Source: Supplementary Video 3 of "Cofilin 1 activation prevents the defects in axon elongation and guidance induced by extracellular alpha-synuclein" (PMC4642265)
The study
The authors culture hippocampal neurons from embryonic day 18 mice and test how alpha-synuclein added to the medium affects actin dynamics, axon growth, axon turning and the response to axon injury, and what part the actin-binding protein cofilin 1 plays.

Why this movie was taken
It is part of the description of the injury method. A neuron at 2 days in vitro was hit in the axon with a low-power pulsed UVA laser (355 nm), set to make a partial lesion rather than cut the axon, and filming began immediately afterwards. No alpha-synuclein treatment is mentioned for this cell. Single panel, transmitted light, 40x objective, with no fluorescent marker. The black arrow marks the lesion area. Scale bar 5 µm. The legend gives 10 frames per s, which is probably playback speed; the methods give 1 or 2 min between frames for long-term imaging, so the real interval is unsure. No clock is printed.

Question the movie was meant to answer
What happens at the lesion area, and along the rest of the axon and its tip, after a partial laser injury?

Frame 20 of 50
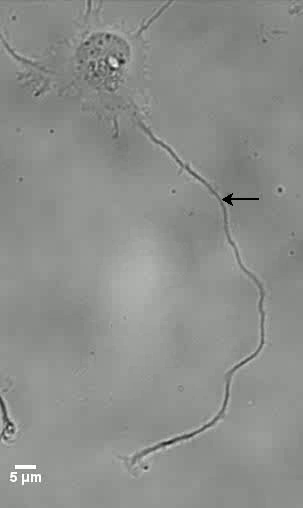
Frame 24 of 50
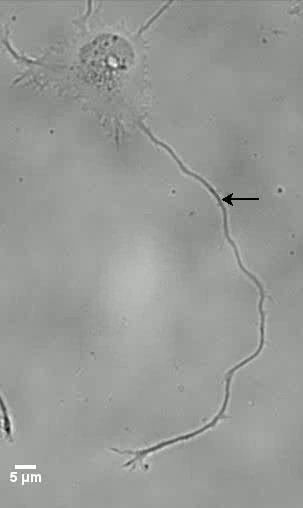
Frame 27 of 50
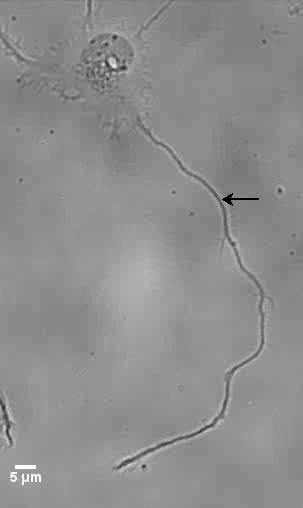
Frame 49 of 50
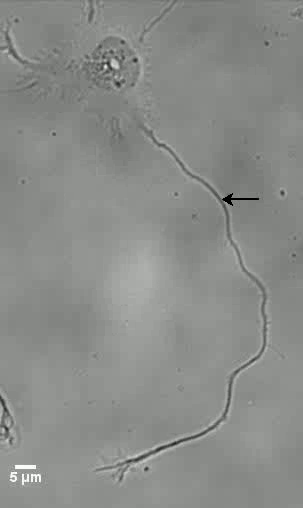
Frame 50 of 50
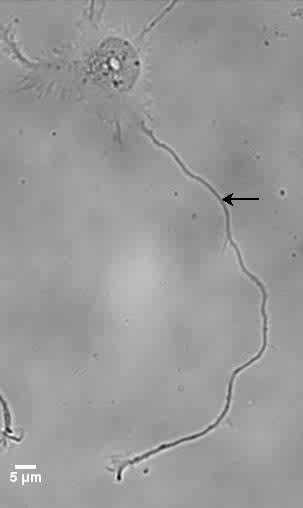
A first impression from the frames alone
The probable nucleus turns in place and the organelle cluster swings away from the axon after a distant axonal hit. Seen: the dome starts elongated across the top of the soma, with granules below it on the side nearer the axon base. By frame 26 it has tilted, and by frames 47-50 it is elongated roughly at right angles to its first orientation, with its dark spots redistributed and the granules on the side away from the axon. Earlier notes put the turn at about 65-80 degrees, mostly after frame 25. The soma outline barely moves, so this is internal. Known: dynein and microtubules can rotate nuclei in other cells. Inference: the nucleus and the organelle (perhaps Golgi/centrosome) cluster turn as one unit. This could be a delayed somatic response to axon injury, an ordinary polarity fluctuation, or a force change as waves leave the axon base. The background does not predict it.

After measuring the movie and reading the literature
A nucleus turns inside an injured young neuron
In one young mouse neuron filmed after a light laser hit on its axon, the probable nucleus turned by about 70-85 degrees, but with one injured and one uninjured cell nothing shows that the injury caused it.

A hippocampal neuron two days in culture received a partial laser hit on its axon and was then filmed. Its cell body holds a smooth dome with dark spots, very probably the nucleus although nothing labels it, a bright inclusion and a patch of granules. Does the dome turn, and do the granules go with it?

What the claim would need and lacks comes first: several injured cells, sham-hit cells, the soma before the hit, and labels. The files hold one injured and one uninjured soma, so the cause is untested.

The dome does turn. Three automatically tracked spots give 84 degrees, four give 86, and adding a fifth, less reliable spot gives 70-73. Fixed debris turns by at most 0.14 degrees. The turn is small for 20 frames, then runs at nearly 3 degrees per frame. Spot spacing is not perfectly constant, with a misfit of up to 0.6 micrometres, and the fifth spot departs from the others in the last frames. The spots also shift by some 6.5 micrometres, so the nucleus does not spin exactly in place.

The granules are harder. I first measured their centroid, found no movement, and read that as the nucleus sliding past a still cluster. The check did not support this: artificially turning the early frames by 74 degrees hardly moved the same measure. With spots and inclusion masked, the soma's texture matches the last frames better when turned by 50-90 degrees than when left alone. This fits the first reader's picture of granules turning with the nucleus, but the clear nuclear area contributes to the match, and simple windows showed no clear move. I leave it open, leaning to shared turning.

Injury? The uninjured neuron of Video 1 also turns its nucleus, by 8-20 degrees depending on the spots, and returns. The injured cell's turn is larger and one-way, yet late. An actin wave leaves the axon base before the fast turn, but waves in the uninjured cell bring no comparable turn. The frame interval is not stated for this movie; at the 1 or 2 min of the Methods, it lasts about 50 or 100 min.

In the parts read, the paper reports axon recovery and waves, not this. Nuclear rotation is known in cerebellar neurons, and the Golgi moves in hippocampal somata. What remains new is one large turn in one injured cell, most likely ordinary nuclear rotation.

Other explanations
(1) Delayed response of the soma to the axon hit, about 0.12. For: larger and one-way compared with the uninjured cell. Against: late onset, 1 cell against 1, no sham, no pre-hit film. (2) Force change from actin waves leaving the axon base, about 0.08. For: a wave leaves near frames 17-18, before the fast turn. Against: waves in Video 1 come with only a small reversible swing; one coincidence in one cell. (3) Rolling of the whole cell-body content, about 0.08. For: soma texture matches best when turned. Against: the inclusion stays within about 3 px and does not clearly make the full turn. (4) Artefact, about 0.02. Compression blocks are visible, but debris turns 0.14 deg at most. Separate question, whether granules turn as one unit with the nucleus or the nucleus slides past them: a check favours shared turning, the fixed windows do not show it, and a check was shown insensitive by; undecided, leaning to shared turning.

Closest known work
PMC11310688 (opened at passages), nearest: nuclear rotation over 10 deg in cultured mouse cerebellar granule cells, reduced without Nesprin-2; cites Wu et al. 2018 for kinesin-1-driven rotation (not opened). Same: neuronal nucleus turning. Differs: migrating cerebellar cells, no injury. PMC4338060 (opened at passages): in cultured hippocampal neurons at DIV 5 the Golgi moves dynamically in the soma and repositions to new principal dendrites. Same: hippocampal soma, organelle position changing. Differs: Golgi label, older cells, no injury, no nuclear turn in the passages read. PMC4245908 (opened): no match for rotation. Left as new: only one large nuclear turn in one hippocampal neuron after an axon hit. The searches for axon injury with nuclear or Golgi reorientation found nothing on the point, but the search covers open titles and abstracts only.

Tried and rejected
My earlier conclusion that the granules stay put is withdrawn: its measure failed a positive control. Other granule measures were unstable. Phase correlation returned about 0 in many frames, apparently locked to fixed overlay or blocks; debris used instead. Automatic track of D lost near frame 30; F merged with E and dropped. Dome edge along rays jumped between edges. Video 1 spot r is of uncertain identity, so the fit was run with and without it.

